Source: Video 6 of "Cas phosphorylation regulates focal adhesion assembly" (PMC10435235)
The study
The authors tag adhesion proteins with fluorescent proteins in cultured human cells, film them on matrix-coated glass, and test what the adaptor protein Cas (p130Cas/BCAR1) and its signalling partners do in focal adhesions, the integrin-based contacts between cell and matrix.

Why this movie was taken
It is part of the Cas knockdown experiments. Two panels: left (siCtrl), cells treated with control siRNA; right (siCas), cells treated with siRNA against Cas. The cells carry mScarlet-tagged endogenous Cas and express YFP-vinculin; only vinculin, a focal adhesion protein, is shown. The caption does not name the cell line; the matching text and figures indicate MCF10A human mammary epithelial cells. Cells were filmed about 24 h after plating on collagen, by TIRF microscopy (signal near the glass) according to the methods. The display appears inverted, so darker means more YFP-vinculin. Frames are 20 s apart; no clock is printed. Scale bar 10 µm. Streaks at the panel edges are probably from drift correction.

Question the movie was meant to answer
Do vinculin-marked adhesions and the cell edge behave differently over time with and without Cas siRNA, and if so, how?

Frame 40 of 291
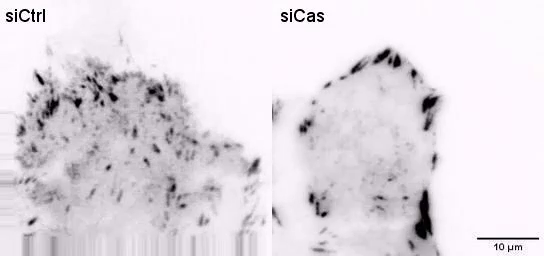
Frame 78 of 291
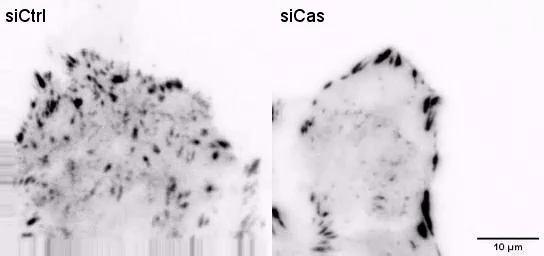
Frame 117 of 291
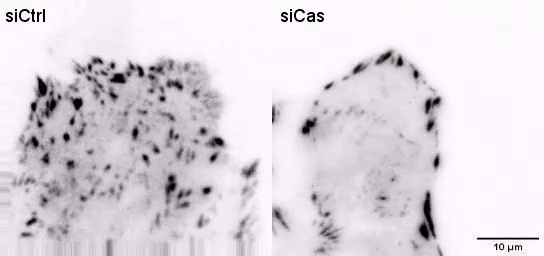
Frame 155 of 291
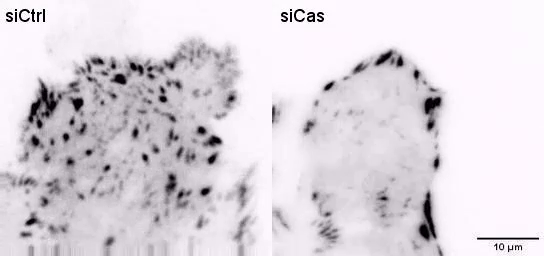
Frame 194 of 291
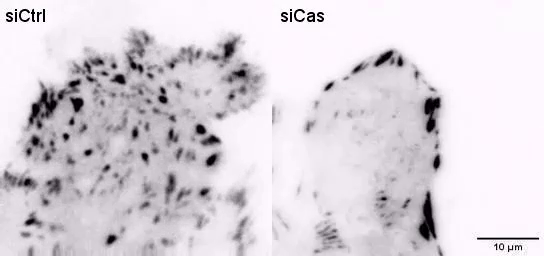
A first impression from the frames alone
Adhesions build on both sides of a cell border in sequence. Seen: small spots appear by about frames 40-66 and turn from a splayed fan into an almost parallel ladder by about frames 148-181. Diagonal streaks in the neighbouring signal at the panel edge become evident around frames 74-83 and persist, and the spindle grows later between them. Inference: adhesion build-up may be mechanically coupled across the border, with strain aligning the bars. The notes report the ladder and spindle, but not the neighbour's streaks or the possible order of response. Part of the neighbour is outside the view, so the order is tentative.

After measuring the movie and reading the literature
Neighbour's adhesion streak predates the growing adhesion ladder
In one filmed Cas-siRNA panel, a row of short cell-to-surface attachments builds up near an apparent cell border over about 20 minutes, but the neighbour's main streak was already there in the first frame and shifts further into view, so the film does not show attachments building on both sides in sequence.

The question is whether adhesions build first in one cell and then across its border, in a way that suggests mechanical coupling. The evidence is one border in one Cas-siRNA panel. The deciding tests (traction, junction marker, wider field, ablation, replicates) cannot be run here, and the ordering test that could be run went against the claim.

The growing half is real. A pale gap at lower left, between an older three-spot group and an older bottom bar, fills with short vinculin bars from about frame 35-44. The new spots reach half of their later level by frame 57, and a separate spindle rises after about 180. Three right-edge regions do not rise in parallel, though the apex does late. Because the file repeats each image about four times, the event takes about 23 minutes by the caption's interval.

The other half fails. The neighbour's main streak is plain in frame 1, at about half of its later level, when the fan is at 11%. Only a fainter second prong becomes clear later, at the very edge. Landmarks move right by a median of 5 pixels, bringing left-edge material into view; the streak tip moves 10-12 pixels, so some local growth or sliding may remain. The first reader's own refuter, streaks entering already formed, is largely met for the main streak.

The turn from fan to ladder by 148-181 is overstated. A calibrated ridge index changes little between frames 40 and 200 and rises clearly only after 240, in 8 of 8 settings.

Coupling is untested. Streak and ladder fluctuations correlate modestly, the streak leading by one to two images (r=0.48, p=0.004 before correction for 11 regions), and a partial correlation of 0.3-0.4 survives; both count against my reading. But the background between them correlates better with each, the three-spot group shows a similar lag, and in the early stable part the raw peak is at zero lag. Cell ownership is itself uncertain, because no membrane or junction is marked.

No other opened movie tests Cas knockdown; 0 of 5 show a matching ladder in sampled frames. The paper calls the adhesions of depleted cells immobile; Figure 5 and its first supplement do not show this site. Nearest published work ties matrix adhesions at contacts to intercellular tension.

Conclusion: local adhesion assembly is seen in one panel; two-sided sequential build-up is not; cause and mechanism are untested.

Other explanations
These are not mutually exclusive.
1. Mechanical coupling across the border (first reader). For: residual correlation (partial r 0.3-0.4); streak, ladder and spindle all high after 240. Against: the streak predates the fan; the correlation is shared with local background; no force or junction data. About 8% for a real causal link.
2. Pure drift or optics. For: 5 px drift; large background sweeps after frame ~180, with some right-side adhesions dimming while left ones brighten. Against: ladder and spindle lie inside the view and rise 6- and 11-fold while three right-edge regions stay flat or fall (36 to 36, 34 to 36, 77 to 59). About 5% for the whole event.
3. Ladder, spindle and streaks all belong to one other cell beside or under the main cell. For: the lower-left region is paler and the border unmarked. Against: nothing decisive. About 25%.
4. Shared late cause (focus, contractility or medium). For: streak, ladder and spindle high after 240; the apex box also rises, 10.8 to 18.2, and so does an upper left-edge patch, about 12 to 65 (not drift-corrected). Against: the three right-edge regions do not rise. About 15%.

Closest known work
Nearest opened: PMC5988567 (passages), Xenopus neural crest: matrix adhesions disassemble near a contact after collision, tension builds across it, and adhesions increase again on separation; FAK/Src inhibition keeps more at the contact. Same: matrix adhesions regulated at a cell contact. Differs: cell type, no Cas knockdown, force measured, opposite direction on contact. PMC10300198 (passages), A431 clusters: MAP4K4 loss stabilises focal adhesions and raises traction and junction tension. Same: adhesion state linked to intercellular force. Differs: no sequential growth in a neighbour in the passages read. PMC10435235 (source, opened): same movie; reports fewer, immobile adhesions. PMC3901934 (abstract only): CAS-vinculin binding and stretch. What is left as new: one example of new vinculin adhesions forming beside an apparent border under Cas siRNA; no new mechanism.

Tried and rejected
A threshold bar count gave 1-5 merged objects and unusable angles; replaced by a ridge-orientation index checked on synthetic fan and parallel bars. A gradient orientation measure was too noisy for the ladder. One script failed on a library argument. Frame-to-frame differences of streak and ladder are uncorrelated (r=-0.01), while detrended levels showed a lagged peak; an imposed lag was recovered as positive control; control regions and backgrounds showed similar or larger values and partial correlation weakened but did not abolish it. After-247 correlations use too few images to read. Early in the movie (35-48) the parallelism index is already about 0.6 with few bars, so it is sensitive to bar number. The siCtrl panel also shows a row of adhesions at its lower left edge by frame 172, by eye only, beside drift padding.

